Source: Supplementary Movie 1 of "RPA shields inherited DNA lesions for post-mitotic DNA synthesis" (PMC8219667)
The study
The authors use high-content imaging of human cell lines to study DNA damage that passes through cell division into daughter cells, and how it is marked and handled there.

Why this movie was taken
To follow two DNA damage-related proteins in the same living cells through mitosis and into G1. The cells are U-2 OS (human cancer line), untreated and growing asynchronously, with no added replication stress. They stably express GFP-tagged 53BP1, an established marker of DNA lesions inherited from the previous cell cycle, and RPA70 tagged with mScarlet at its own gene; RPA binds single-stranded DNA. Three panels show the same field: left, GFP-53BP1 (grey); middle, RPA70-mScarlet (grey); right, the merge, with 53BP1 in green and RPA70 in red. Fluorescence time-lapse with a 20x objective, one frame every 30 min; the printed clock runs from 0 to 1170 min. Scale bar 10 µm.

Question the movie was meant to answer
How are 53BP1 and RPA70 distributed in cells before, during and after division, and how do their patterns compare in space and time?

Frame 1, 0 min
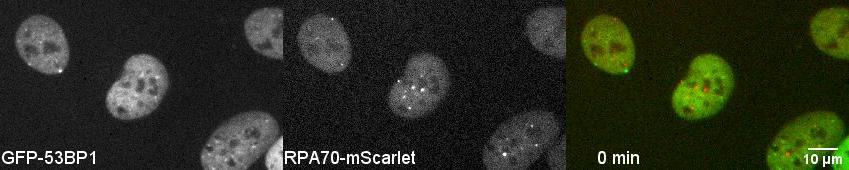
These U-2 OS cells carry two reporters of different DNA problems. RPA coats exposed single-stranded DNA, at forks, resected breaks or under-replicated stretches. 53BP1 binds modified nucleosomes around double-strand breaks and restrains end resection. From other work, DNA left incompletely replicated can pass through mitosis, when 53BP1 recruitment to breaks is suppressed, and then be enclosed in large 53BP1 nuclear bodies in G1 daughters. Following both proteins through division should show whether RPA-marked sites before mitosis relate to 53BP1-marked sites afterwards, and whether the two ever share a lesion.

For now, all clearly visible cells are in interphase, with smooth, intact nuclei. Most 53BP1 is a freely distributed nucleoplasmic pool, excluded from dark areas that are probably nucleoli. The central cell concentrates RPA into several sharp foci, while its 53BP1 shows only faint local enrichments; the merge shows RPA foci largely without matching 53BP1. A neighbour instead has a compact 53BP1 focus at its nuclear edge and only a few weak RPA spots. So unstressed cells already carry both marks, mostly apart. The RPA-rich cell may be in late S or G2, but U-2 OS cells maintain telomeres by recombination (ALT), so some foci could be telomeric. One frame cannot decide.

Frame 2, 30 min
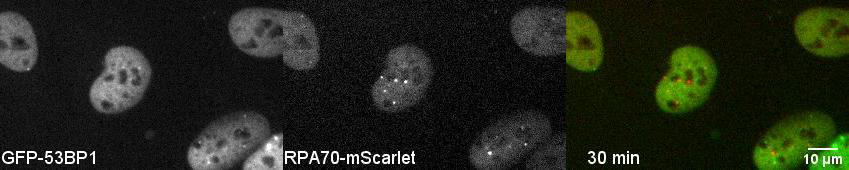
The central cell is still in interphase, and its RPA-coated sites are lasting structures. Its nucleus keeps the same indented outline and the same nucleoli-like dark areas, and about five bright RPA foci hold roughly the same arrangement within it. The lower neighbour also keeps its brightest RPA focus. Persistence over half an hour argues against brief fork encounters, and fits single-stranded DNA that stays exposed or is continually regenerated, at slowly resolving replication sites or at ALT telomeres. Two time points cannot separate these.

53BP1 has not moved onto the RPA foci. Most of it remains nucleoplasmic; two weak enrichments beside the dark areas persist, while others have faded into the background. The neighbour's compact 53BP1 focus at the nuclear edge is also much weaker, perhaps through partial disassembly, though a small focus shift could do the same. The two marks therefore remain largely separate before any division, with no sign yet of mitotic entry.

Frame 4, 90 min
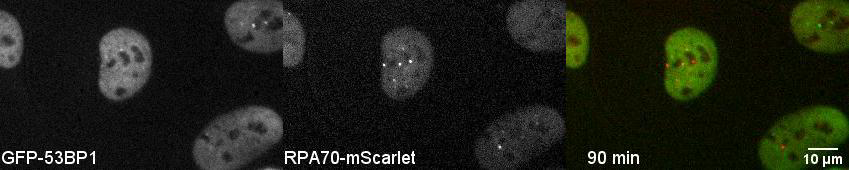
The cells keep RPA-marked and 53BP1-marked sites separate, and the two marks also behave differently over time. In the central cell, the three RPA foci strung across the nucleus endure, now for 90 minutes, while those nearer its lower end weaken. The lower neighbour likewise keeps one dominant RPA focus as its small 53BP1 spots fade. Single-stranded DNA at the lasting sites is probably being maintained rather than quickly repaired, though late replication and ALT telomeres both still fit.

53BP1 is more changeable. The upper neighbour, nearly even at 60 minutes, now shows a few compact 53BP1 foci without matching RPA spots, consistent with rapid recruitment to breaks with little exposed single-stranded DNA, unless a focus shift revealed existing ones. The central cell's two weak enrichments, which I called persistent, were both lost at 60 minutes and only one is clear again, so they are not secure lesions. Its nucleus has a shallower indentation but remains intact, so mitosis has not begun.

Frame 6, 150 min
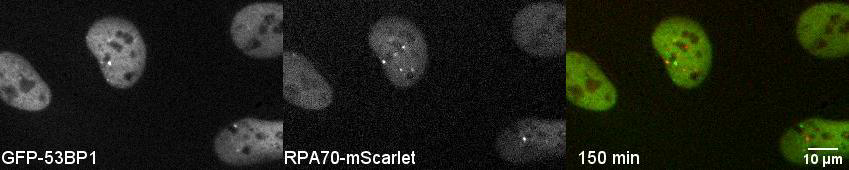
The central cell has marked a new site with 53BP1 while still in interphase. A compact focus, absent at 90 minutes, is bright by 120 minutes and remains at 150, so it assembled within one frame interval and has lasted at least 30 minutes. It probably reflects local recruitment from the nucleoplasmic pool to a break. It lies a few micrometres from the RPA focus at the indented edge but does not overlap it, so 53BP1 has not been added to that RPA site.

The same cell's RPA foci persist, though the middle one of the three dims. Two toward the lower end are distinct again, so the weakening I noted earlier was not lasting resolution.

The neighbours repeat the contrast: the upper one loses its 53BP1 foci over the hour, while the lower one keeps its dominant RPA focus and gains a separate 53BP1 focus beside a nucleolus-like area. Repair or a focus shift could explain the loss. No nucleus shows mitotic entry.

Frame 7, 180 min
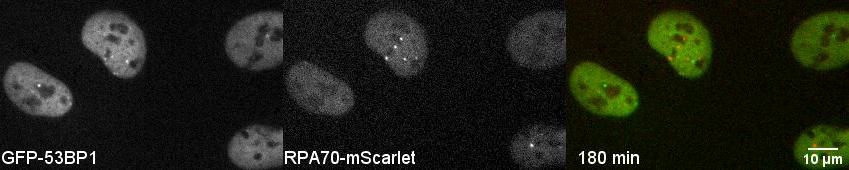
The elongated cell beside the central nucleus's indented side has concentrated 53BP1 into a sharp focus at the border of a nucleolus-like area. Only a faint spot lay there at 150 minutes, so the focus probably grew from a small existing accumulation, though a focus shift could exaggerate the gain. RPA shows no matching focus, which fits a break with little exposed single-stranded DNA.

The central cell's bright 53BP1 focus of 120 and 150 minutes has dimmed sharply, but a faint spot remains at the same place beside the nucleolus-like area. The lesion may have shed most of its 53BP1 or moved slightly out of focus; one frame cannot show that it was resolved. Smaller 53BP1 spots now appear toward the lower end, one close to the RPA foci there but not clearly on them.

Its five RPA foci keep their arrangement and the middle one is bright again, so its earlier dimming was not resolution. The lower neighbour likewise keeps its dominant RPA focus while its 53BP1 spots fade. All nuclei remain in interphase.

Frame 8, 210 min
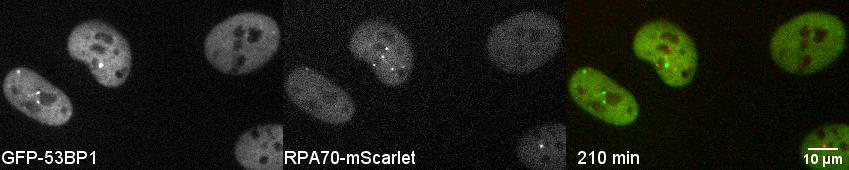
The central cell concentrates 53BP1 into a single bright focus beside the nucleolus-like area at its indented side, where only a weak spot remained at 180 minutes. Allowing for the nucleus's movement, it lies within about 1 µm of where the 120–150 minute focus would now be. The same lesion has therefore probably brightened again, either by recruiting more 53BP1 or by returning to focus, though a new break nearby could look the same. The smaller spot beside the lower nucleolus-like area has meanwhile faded. The new focus sits about 3 µm from the nearest of the persistent RPA foci, so even within a few micrometres the two proteins mark different sites.

The elongated neighbour now carries several 53BP1 foci, a cluster around its nucleolus-like area and one near its upper end, with no clear RPA counterparts. The lower neighbour keeps its dominant RPA focus. All nuclei remain intact, so this reorganisation belongs to interphase.

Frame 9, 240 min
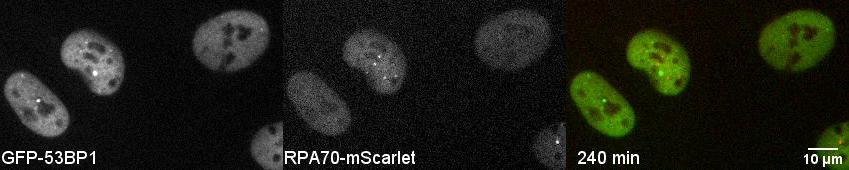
The central cell keeps 53BP1 loaded at the site beside its indented-side nucleolus-like area: the focus is as bright as at 210 minutes, more compactly round, and in the same place relative to that area as the nucleus shifts. 53BP1 is therefore probably being retained at one unresolved lesion. This adds some weight to the idea that the 120–150 minute focus was the same lesion, though the dip between them stays unexplained. Two faint 53BP1 spots also appear next to the upper nucleolus-like areas, but similar weak enrichments have come and gone before, so I would not yet call them lesions.

The persistent RPA foci remain near the 53BP1 focus without clearly coinciding with it, so holding 53BP1 there has not come with a visible build-up of RPA.

The elongated neighbour has reduced its 53BP1 cluster to one main focus, through disassembly, merging or a focus shift. The lower neighbour retains its dominant RPA focus. No visible nucleus shows mitotic entry.

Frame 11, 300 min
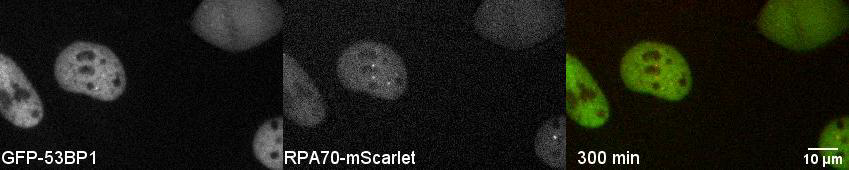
The upper neighbour has entered mitosis, the first division in this movie. By 270 minutes its nucleus is irregular and mottled, as expected for condensing chromatin in prophase. By 300 minutes the envelope has broken down: both proteins spread dimly through a much larger, rounded cell, and 53BP1 leaves a dark band across it, probably the metaphase plate seen edge-on. Neither protein shows foci there. For 53BP1 this fits the mitotic block known from other work, in which phosphorylation prevents its binding to damaged chromatin [PMC6751209], although this cell had no prominent foci beforehand.

The central cell stays in interphase and loses its bright 53BP1 focus over the hour, through a dimmer stage at 270 minutes, while several RPA foci persist, so the retention I inferred at 240 minutes was limited. The elongated neighbour also loses its 53BP1 focus. Its nucleus is still bounded, and it is neither clearly brighter nor more mottled than before, so it shows no clear sign of prophase yet.

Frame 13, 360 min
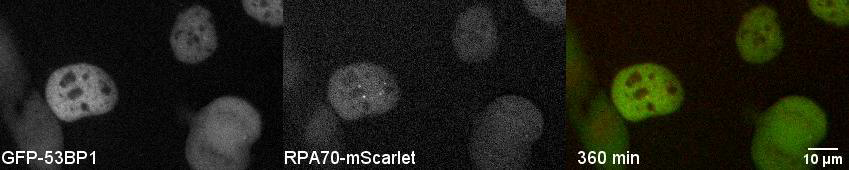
The first dividing cell has completed chromosome segregation and is rebuilding daughter nuclei. By 330 minutes it has a lobed, compact nucleus with a second one at the field edge, and by 360 minutes both are smoother, with nucleolus-like dark areas returning. Both proteins are concentrated in these nuclei again, as expected once envelopes re-form and import resumes. Neither daughter shows a bright 53BP1 body or RPA focus yet. It may have inherited little damage, or it may be too early in G1.

The elongated neighbour has also entered mitosis: its nuclear boundary is gone at 330 minutes, when a band of 53BP1 exclusion crosses the cell, and two dim masses at 360 suggest it is dividing. The lower neighbour is the more informative case. It keeps its dominant RPA focus at 330 minutes, when its nucleus is mottled as in prophase, but after envelope breakdown both proteins are diffuse and that focus is no longer evident. RPA may have been released or the lesion processed, although rounding could take it out of focus. The central cell remains in interphase with its RPA foci.

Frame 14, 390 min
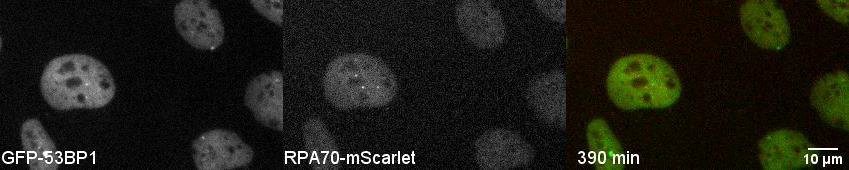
Newly divided cells are now marking DNA with 53BP1 as they enter G1. The first division's visible daughter, which lacked a focus at 360 minutes, has assembled a bright one at its nuclear edge, so that frame was probably just too early. The lower cell has gone from diffuse mitotic signal to what are probably two daughter nuclei, each bounded and regaining nucleolus-like areas. One has a sharp 53BP1 focus and the other a weaker spot near its edge. A daughter of the elongated cell also carries a bright focus. Recurrence in several new nuclei argues against a chance focus shift and fits the return of 53BP1 binding after mitosis, probably on inherited lesions.

None of these sites has a clear RPA focus. The lower cell's dominant pre-mitotic RPA site could have become a 53BP1-marked lesion, but its locus cannot be traced through mitosis. The undivided central cell keeps its RPA foci, with a small 53BP1 spot lying between them rather than on them.

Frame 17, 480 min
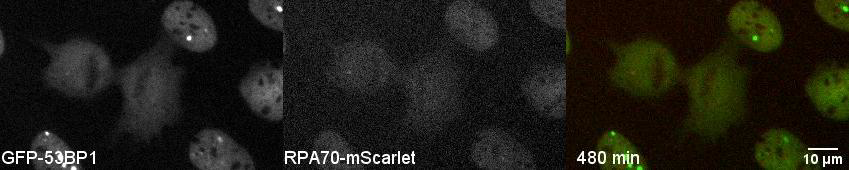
The central cell has divided, and RPA loosens from its nucleus before 53BP1 does. At 420 minutes it keeps RPA foci and one small 53BP1 focus beside them. By 450 minutes 53BP1 is mottled as prophase chromatin condenses, and that focus is no longer distinct. Free RPA is already spilling out: its nuclear signal falls by about 40% and a haze surrounds the nucleus, while 53BP1 stays nuclear. The envelope is probably starting to leak, letting RPA out ahead of 53BP1, which may be held by chromatin or its larger size. Two RPA foci nevertheless remain, so RPA there is held on DNA. By 480 minutes both proteins fill two dim, connected cell bodies, each with a dark band of 53BP1 exclusion: probably segregated chromosomes in late anaphase or telophase. One faint RPA spot remains, away from the dark band, so I cannot call it a chromosomal lesion.

The earlier daughters show the G1 side. The upper one builds a bright 53BP1 body beside a nucleolus-like area, from a faint spot at 420 minutes. This is not the edge focus from 390 minutes, which faded. Other new nuclei also retain bright foci without RPA counterparts, which fits growing 53BP1 bodies shielding inherited lesions.

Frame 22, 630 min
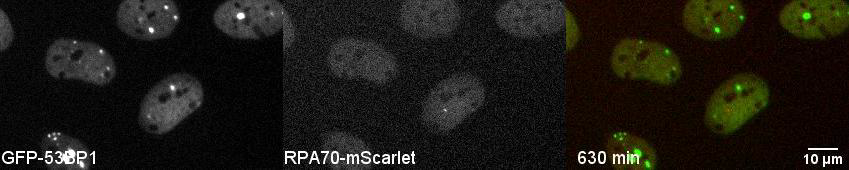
The central cell's two daughters enter G1 and build bright 53BP1 foci only after a lag. By 510 minutes both have rebuilt nuclei with nucleolus-like areas, and 53BP1 is mostly nucleoplasmic, although one daughter already has a weak spot near its edge. The lower daughter then assembles a bright body beside a nucleolus-like area between 540 and 570 minutes and keeps it through 630, with a smaller focus near one pole. Its sister, the one with the early edge spot, has several small foci by 600 minutes. Nuclear import therefore precedes most visible assembly, probably as 53BP1 regains chromatin binding and accumulates on inherited lesions.

RPA behaves differently. The lower daughter has a faint focus at 510 minutes, before its 53BP1 body, and holds it for two hours at a separate site about 8 µm away, without 53BP1. A still fainter RPA spot comes and goes at the same nucleus's rim. So some single-stranded DNA stays exposed in early G1, when replication is unlikely; inherited damage or an ALT telomere could explain it. It is unlikely to be the faint spot seen at 480 minutes, which lay in the sister.

Older daughters retain large 53BP1 bodies without RPA counterparts, supporting long-lived shielding. In other work, too, RPA is mainly absent from 53BP1 bodies [PMC5751214].

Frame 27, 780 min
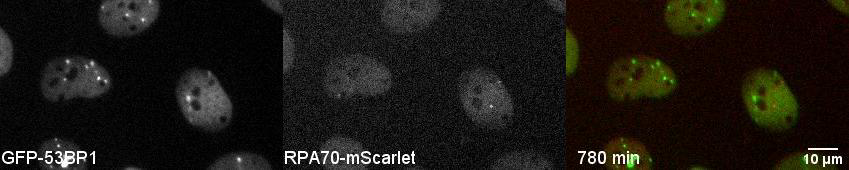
The right-hand daughter of the central cell keeps its two marks on separate stretches of DNA well into the hours after division. Its 53BP1 body stays beside the same nucleolus-like areas as the nucleus turns, now for about 3.5 hours, and its main RPA focus has lasted about 4.5 hours some 7–9 µm away. The sites therefore move with the nucleus yet stay distinct. A dimmer RPA spot also recurs at this nucleus's rim, where a faint one lay soon after division, so the cell probably carries two long-lived RPA sites. A faint 53BP1 enrichment near the main RPA focus at 750 minutes is gone by 780, so it does not establish recruitment there. The RPA-coated sites are probably lasting structures, such as ALT telomeres or inherited damage, rather than forks.

The sister shows that 53BP1 marking is not all set at G1 entry. Its foci thin to one dominant spot by 660–690 minutes, then rise to about six by 750–780, suggesting renewed recruitment, though a focus shift could contribute. No bright RPA foci match them; only a weak RPA spot appears on and off at its rim from 690. The upper daughter holds its large body through 750 minutes, but only smaller foci are evident at 780, perhaps reflecting shrinkage or defocus.

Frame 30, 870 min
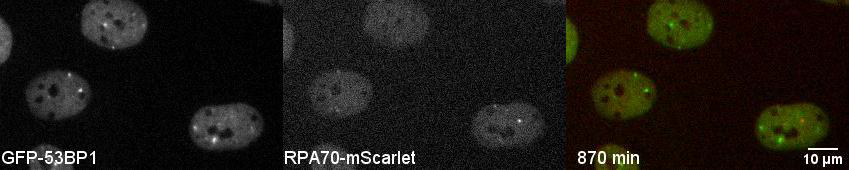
The central cell's left-hand daughter clears most of its 53BP1 foci without visible RPA taking their place. About six remain at 810 minutes, but two dominate by 840 and persist, dimmer, at 870. The rise I read as renewed recruitment was therefore mostly temporary, probably short-lived repair responses, although the nucleus also changes shape and a focus shift could contribute. Loss of 53BP1 can accompany S-phase entry in other work, but this movie has no S-phase marker and the nucleus shows no burst of RPA foci.

Its sister separates lasting from transient 53BP1 sites within one nucleus. The body beside the nucleolus-like areas endures, now about five hours, while a site near one nuclear pole brightens by 840 minutes and fades by 870, and two other spots last only about one frame. The RPA focus stays sharp across the nucleus, now about six hours old, still without 53BP1. Long persistence has thus not converted either mark into the other.

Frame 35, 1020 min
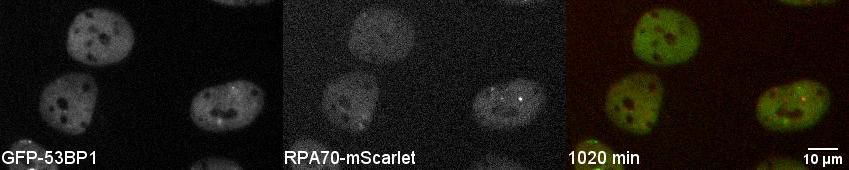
The daughters are dismantling most of their 53BP1 assemblies, while RPA holds its ground. The upper nucleus loses its remaining compact 53BP1 foci by 930 minutes and stays nearly even. The left daughter loses its pair by about 930, briefly concentrates 53BP1 beside its largest nucleolus-like area until 960, then dims that to a faint trace. A similar loss in nuclei of different division times makes focus shift alone less likely and fits lesion repair or 53BP1 body dissolution, which in other work happens mostly in early S phase [PMC5751214], though S phase remains unproven here.

The right daughter adds several short-lived 53BP1 foci at 900 minutes, but its older body beside the nucleolus-like areas outlasts them, weaker and more diffuse after about 7.5 hours. Its main RPA focus, now about 8.5 hours old, strengthens instead: its contrast over the nucleoplasm, about 0.7–1.2 up to 780 minutes, reaches 1.5–1.7 by 960–1020. More RPA has probably loaded there, although better focus could add to the gain. The dimmer rim RPA site also endures, and another weak spot near it from 930 comes and goes. A faint 53BP1 spot lies about 3 µm from the main RPA focus at 960 and 1020, but not on it.

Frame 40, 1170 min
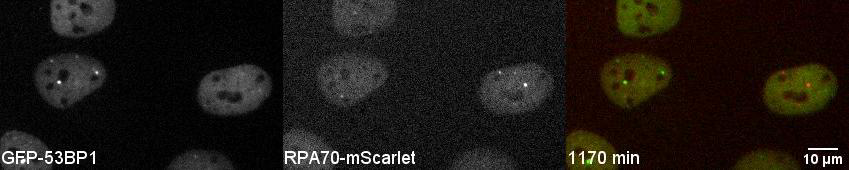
The left daughter marks DNA with 53BP1 again more than nine hours after division, at positions it used before. Small foci appear by 1050. A bright one beside its largest nucleolus-like area appears at 1080, is missing at 1110, then returns at 1140 with another beside a second such area; both are bright at 1170. The first lies where 53BP1 gathered at 930–960, and the second beside the area that carried a bright focus until about 900. Recurrence there suggests 53BP1 reloading on unresolved lesions, although focus shifts could explain the gaps. Its weak rim RPA spot remains elsewhere.

The right daughter does the reverse. Its old 53BP1 body fades into the nucleoplasm after roughly 8.5–9 hours, and small foci at its poles vanish by 1140. Its main RPA focus persists, now about 11 hours old and near its strongest, and the older rim RPA site brightens to a clear focus by 1110, then dims slightly.

RPA sites gain no lasting 53BP1 even as the body dissolves. The one possible overlap is a faint 53BP1 spot on the main RPA focus at 1050, gone by 1080, which could be brief recruitment or chance. Across this movie the marks stay mostly separate; RPA foci can outlast 53BP1 bodies, but S phase and ALT telomeres remain untested.

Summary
RPA70 coats exposed single-stranded DNA, while 53BP1 binds damage-modified chromatin and, in other work, shields inherited lesions in G1. Before division (0–420 min), the central U-2 OS cell kept several RPA foci for hours, while its 53BP1 was mostly nucleoplasmic, with foci that formed and faded. Neighbours began dividing from about 270–300 min and the central cell at about 450–480 min, when RPA leaked from the prophase nucleus before 53BP1 did. After envelope breakdown both proteins spread through the cell, 53BP1 was excluded from the probable chromosomes, and foci largely disappeared. Nuclei re-formed first; bright 53BP1 bodies then appeared, by 390–450 min in early daughters and by 570 min in one central daughter. That daughter's body lasted until roughly 1050–1080 min, perhaps dissolving around S-phase entry, which the movie cannot date. Its main RPA focus, seen from 510 min, grew stronger and was still bright at 1170 min, and a dimmer RPA site at the nuclear rim recurred from 540 min. The sister's smaller 53BP1 foci came, went and returned late at earlier positions.

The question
The movie answers the descriptive question clearly for these few cells. RPA foci dominate in some cells before division (0–420 min), both proteins become diffuse in mitosis (300, 360 and 480 min), and prominent 53BP1 bodies follow in daughters (390–450 and 540–630 min). The separation in time is incomplete, because some 53BP1 foci precede mitosis and RPA foci are present after it. In space the marks lie apart: across the clear RPA foci, 53BP1 is no higher at the focus than elsewhere in the same nucleus, apart from one faint, one-frame overlap at 1050 min. This agrees with other work, where RPA is mainly absent from 53BP1 bodies [PMC5751214], and suggests two distinct kinds of heritable lesion. Whether any RPA-marked site becomes a 53BP1 body is not answered: no locus can be followed through mitosis.

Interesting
First, one daughter holds an RPA focus for about 11 hours from early G1 with no lasting 53BP1, and its contrast nearly doubles while the nearby 53BP1 body fades. In the study's second movie, of RPA alone, a nucleus shows RPA foci for most of the more than 24 hours between two divisions, loses visible foci in mitosis, and its daughters show foci again within about two hours. RPA loss in mitosis therefore need not mean repair. The site could be an ALT telomere or inherited single-stranded DNA. I am confident of its persistence, but not of its identity. Telomere and PML labelling, and comparison with an ALT-negative line, would test this.

Second, RPA left the central cell's prophase nucleus while 53BP1 stayed (450 min) and two RPA foci remained. This separates free RPA from RPA held on DNA just before chromosomes segregate. Confidence is moderate, since it is one frame of one cell. Faster imaging with an import reporter would test it. By contrast, a special link between 53BP1 bodies and nucleoli is not supported: bright foci lie about as far from the nearest nucleolus-like area as random points do (medians 2.1 and 2.4 µm).

Third, the central cell's daughters differ: one builds a lasting body, while the other carries several fluctuating foci, some at recurring positions. Damage may be inherited unequally or handled differently; other work reports frequent symmetry between sisters [PMC5751214]. Confidence is low from one pair. Many sister pairs, imaged in z-stacks with a cell-cycle reporter such as PCNA, would test this and show whether dissolution coincides with S phase.

